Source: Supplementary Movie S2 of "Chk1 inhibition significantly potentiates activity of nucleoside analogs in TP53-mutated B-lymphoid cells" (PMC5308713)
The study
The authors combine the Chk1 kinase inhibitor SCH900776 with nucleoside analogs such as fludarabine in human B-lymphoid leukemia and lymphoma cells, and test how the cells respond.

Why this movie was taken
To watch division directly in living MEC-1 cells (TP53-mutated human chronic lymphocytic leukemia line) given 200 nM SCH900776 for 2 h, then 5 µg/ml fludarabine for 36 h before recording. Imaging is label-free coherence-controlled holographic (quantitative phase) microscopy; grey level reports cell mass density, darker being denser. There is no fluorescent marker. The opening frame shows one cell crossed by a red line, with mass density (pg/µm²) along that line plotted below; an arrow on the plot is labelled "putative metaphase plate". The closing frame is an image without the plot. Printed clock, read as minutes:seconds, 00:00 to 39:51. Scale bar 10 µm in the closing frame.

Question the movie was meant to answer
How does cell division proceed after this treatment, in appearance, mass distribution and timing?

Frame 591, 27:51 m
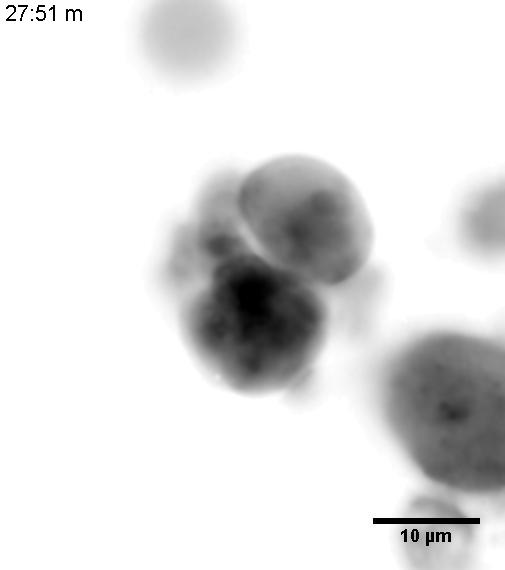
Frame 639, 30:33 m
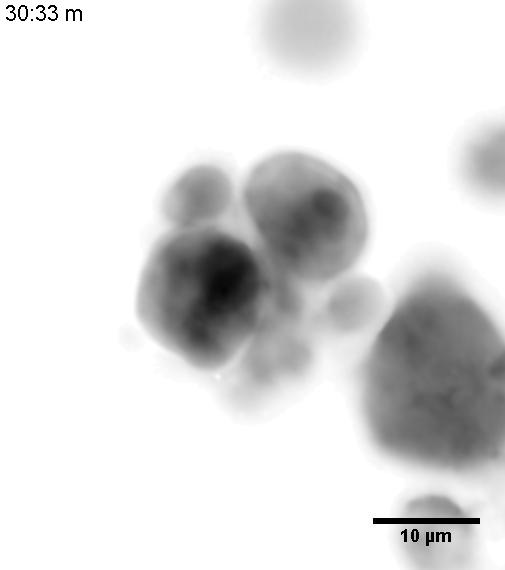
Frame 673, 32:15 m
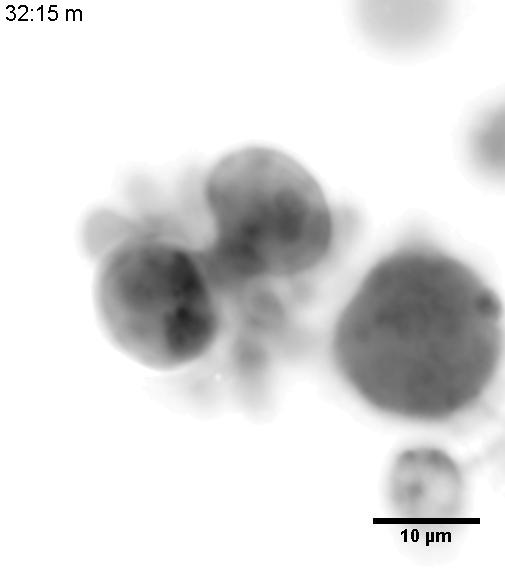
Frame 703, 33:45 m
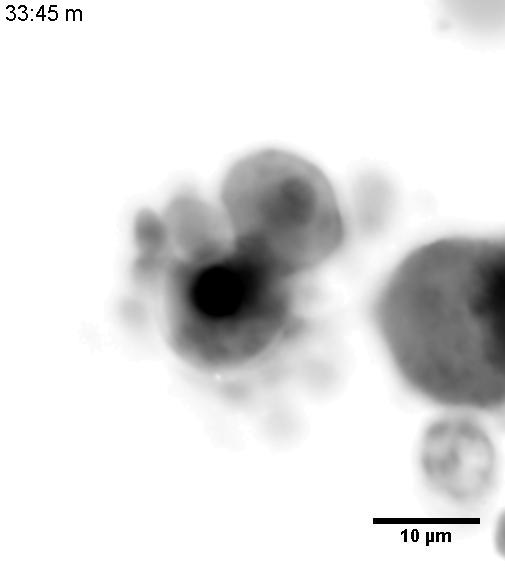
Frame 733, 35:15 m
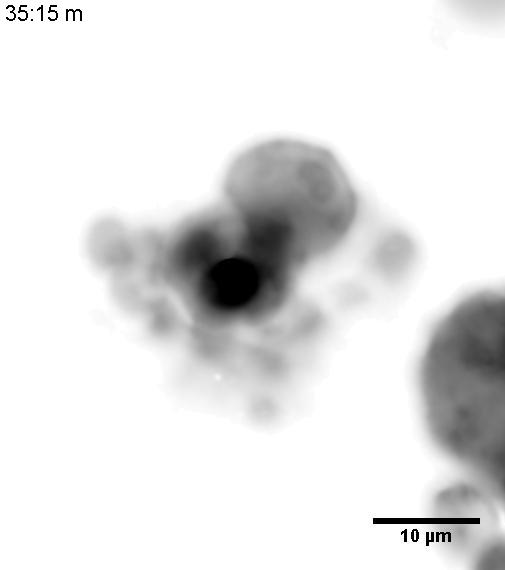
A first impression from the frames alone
One body compacts repeatedly while its joined partner stays almost unchanged. Seen: dense cores form and loosen at about 26:42, 28:15, 30:15, 31:51, 33:15 and 35:15-35:27, roughly every one and a half to two minutes. The paler body stays about 12 µm wide with no matching gain. Established: in cytokinesis with unbalanced polar contractility, cytoplasm surges between future daughters and their sizes change in opposition. Inference: the absence of that see-saw suggests a local contraction-relaxation cycle in one compartment, with a closed or high-resistance neck, and with mass borrowed from its own blebs or stacked along the viewing axis. A confined oscillator in a possibly dying mitotic cell is unusual. The period rests on only six events.

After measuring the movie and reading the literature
Dark cores come with folding, not proven rhythm
In one drug-treated leukemia cell trying to divide, very dark spots came and went in one half whenever the whole two-part cell folded up more tightly, but no reliable rhythm was found, that half did not narrow, and a single flat view cannot say whether contraction, stacking or turning made the spots.

What the claim lacks comes first. The rhythm was tested and not found, and the closed neck, depth and any motor protein cannot be tested in this single projected view.

A MEC-1 leukemia cell given a Chk1 inhibitor and fludarabine blebs and pinches into two joined bodies. The first reader saw the denser one compact every 90-120 s while its partner stayed still.

The dark cores are real: seven times between 26:42 and 35:24, dense area reached 17-43 µm², with troughs of 0-18. Total mass stayed at 537±8 pg, so mass moved and the display did not rescale. Clipping hides true peak heights.

The best period, 106 s, does not beat correlated noise (p=0.07-0.18; 0.14-0.25 with another mask). The test detects a strong sine in 92% of trials but a half-size one in only 22%. Regularity of mean-density peaks reached p=0.026, uncorrected. Compaction in outline is not seen: the denser body's area is unrelated to the cores, and its cross-width rose in 4 of 6 testable events, falling in 1. The partner's mass is steady on average, yet its outer density dipped in 4 of 6 events, so a see-saw cannot be dismissed and a closed neck cannot be inferred.

The clearest correlate is folding. In 6 of 6 events with troughs on both sides, the whole cluster was more tightly folded than at either neighbour, by measures that ignore the core's darkness. Correlations were -0.62 to -0.65 (p=0.0005). A higher-threshold long axis and an unstable window did not show it. Folding would pile material along the light path, but my simplest version, overlap of the two bodies, fits only 1 of 7 cores; the other 6 lie in the denser body. Bleb mass was below both neighbours in just 2 of 6. Stacking within that body, local contraction, and turning of condensed chromatin all remain open. I put folding and stacking at about 50%, local contraction at 28%, chromatin at 15%.

The untreated movie ends too early to compare. The paper reports blebbing and unequal mass division only; its stills show nothing more. Dense blebbing cells in phase imaging and vigorous contractions of suspended B cells are known. This is one cell, and the link between cores and folding is all that is added.

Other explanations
1) Local, non-periodic contraction of B with axial thickening (28%). For: 6 of 7 cores lie in B rather than on A; vigorous blebbing. Against: B outline does not shrink and its cross-width rises in 4 of 6 events. May be what drives the folding.
2) Condensed chromatin turning in view or focus (15%). For: two dense spots persist inside B at 35:45-36:27; pulverized chromosomes in Figure S6. Against: cores gone from about 36:50; no DNA label.
3) Confined periodic oscillator, closed neck (3%). For: interval CV p=0.026 for mean density, uncorrected. Against: all five spectral tests and the autocorrelation tests in checks are above 0.05 for the core or density traces over the full window.
4) A-B see-saw through an open neck (4%). For: pale-body outer density lower than both neighbours in 4 of 6 events. Against: no overall correlation of A mass or density with cores.
5) Display rescaling (<1%): constant mass excludes it.

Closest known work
Nearest opened: PMC6994697 (passages), quantitative phase imaging of dying prostate-line cells: high cell density with intensive blebbing ('dance of death') and a score of pixel change. Same method and general behaviour; differs in adherent cells and no dividing pair. PMC2705188 (passages): vigorous RhoA/myosin contractions of suspended B cells (DT40) and mitotic fibroblasts after microtubule loss; different trigger; its reference list includes Paluch 2005 on shape oscillations. PMC8065111 (passages): unequal pressure between halves destabilises the furrow and polar blebs relieve it, citing Sedzinski 2011 (not opened). PMC8982894 (search abstract only): periodic cortical waves in mouse blastomeres. Left as new: only that in this one cell dense cores coincide with folding in 6 of 6 testable events.

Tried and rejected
My first reading, that cores mostly sit where A and B overlap, was rejected: only 1 of 7 events fits, so its probability was lowered and 'artefact' withdrawn. Automatic circle fits to A locked on internal edges or swallowed the waist (spikes to 19 µm); hand-tracked disks replaced them. A crashed run was rerun. A jittering cluster window (mass SD 57 pg) gave no core-spread correlation (-0.06); a smoothed window restored it, a choice made after the failure. Ten searches of open titles and abstracts found no confined dry-mass oscillator.

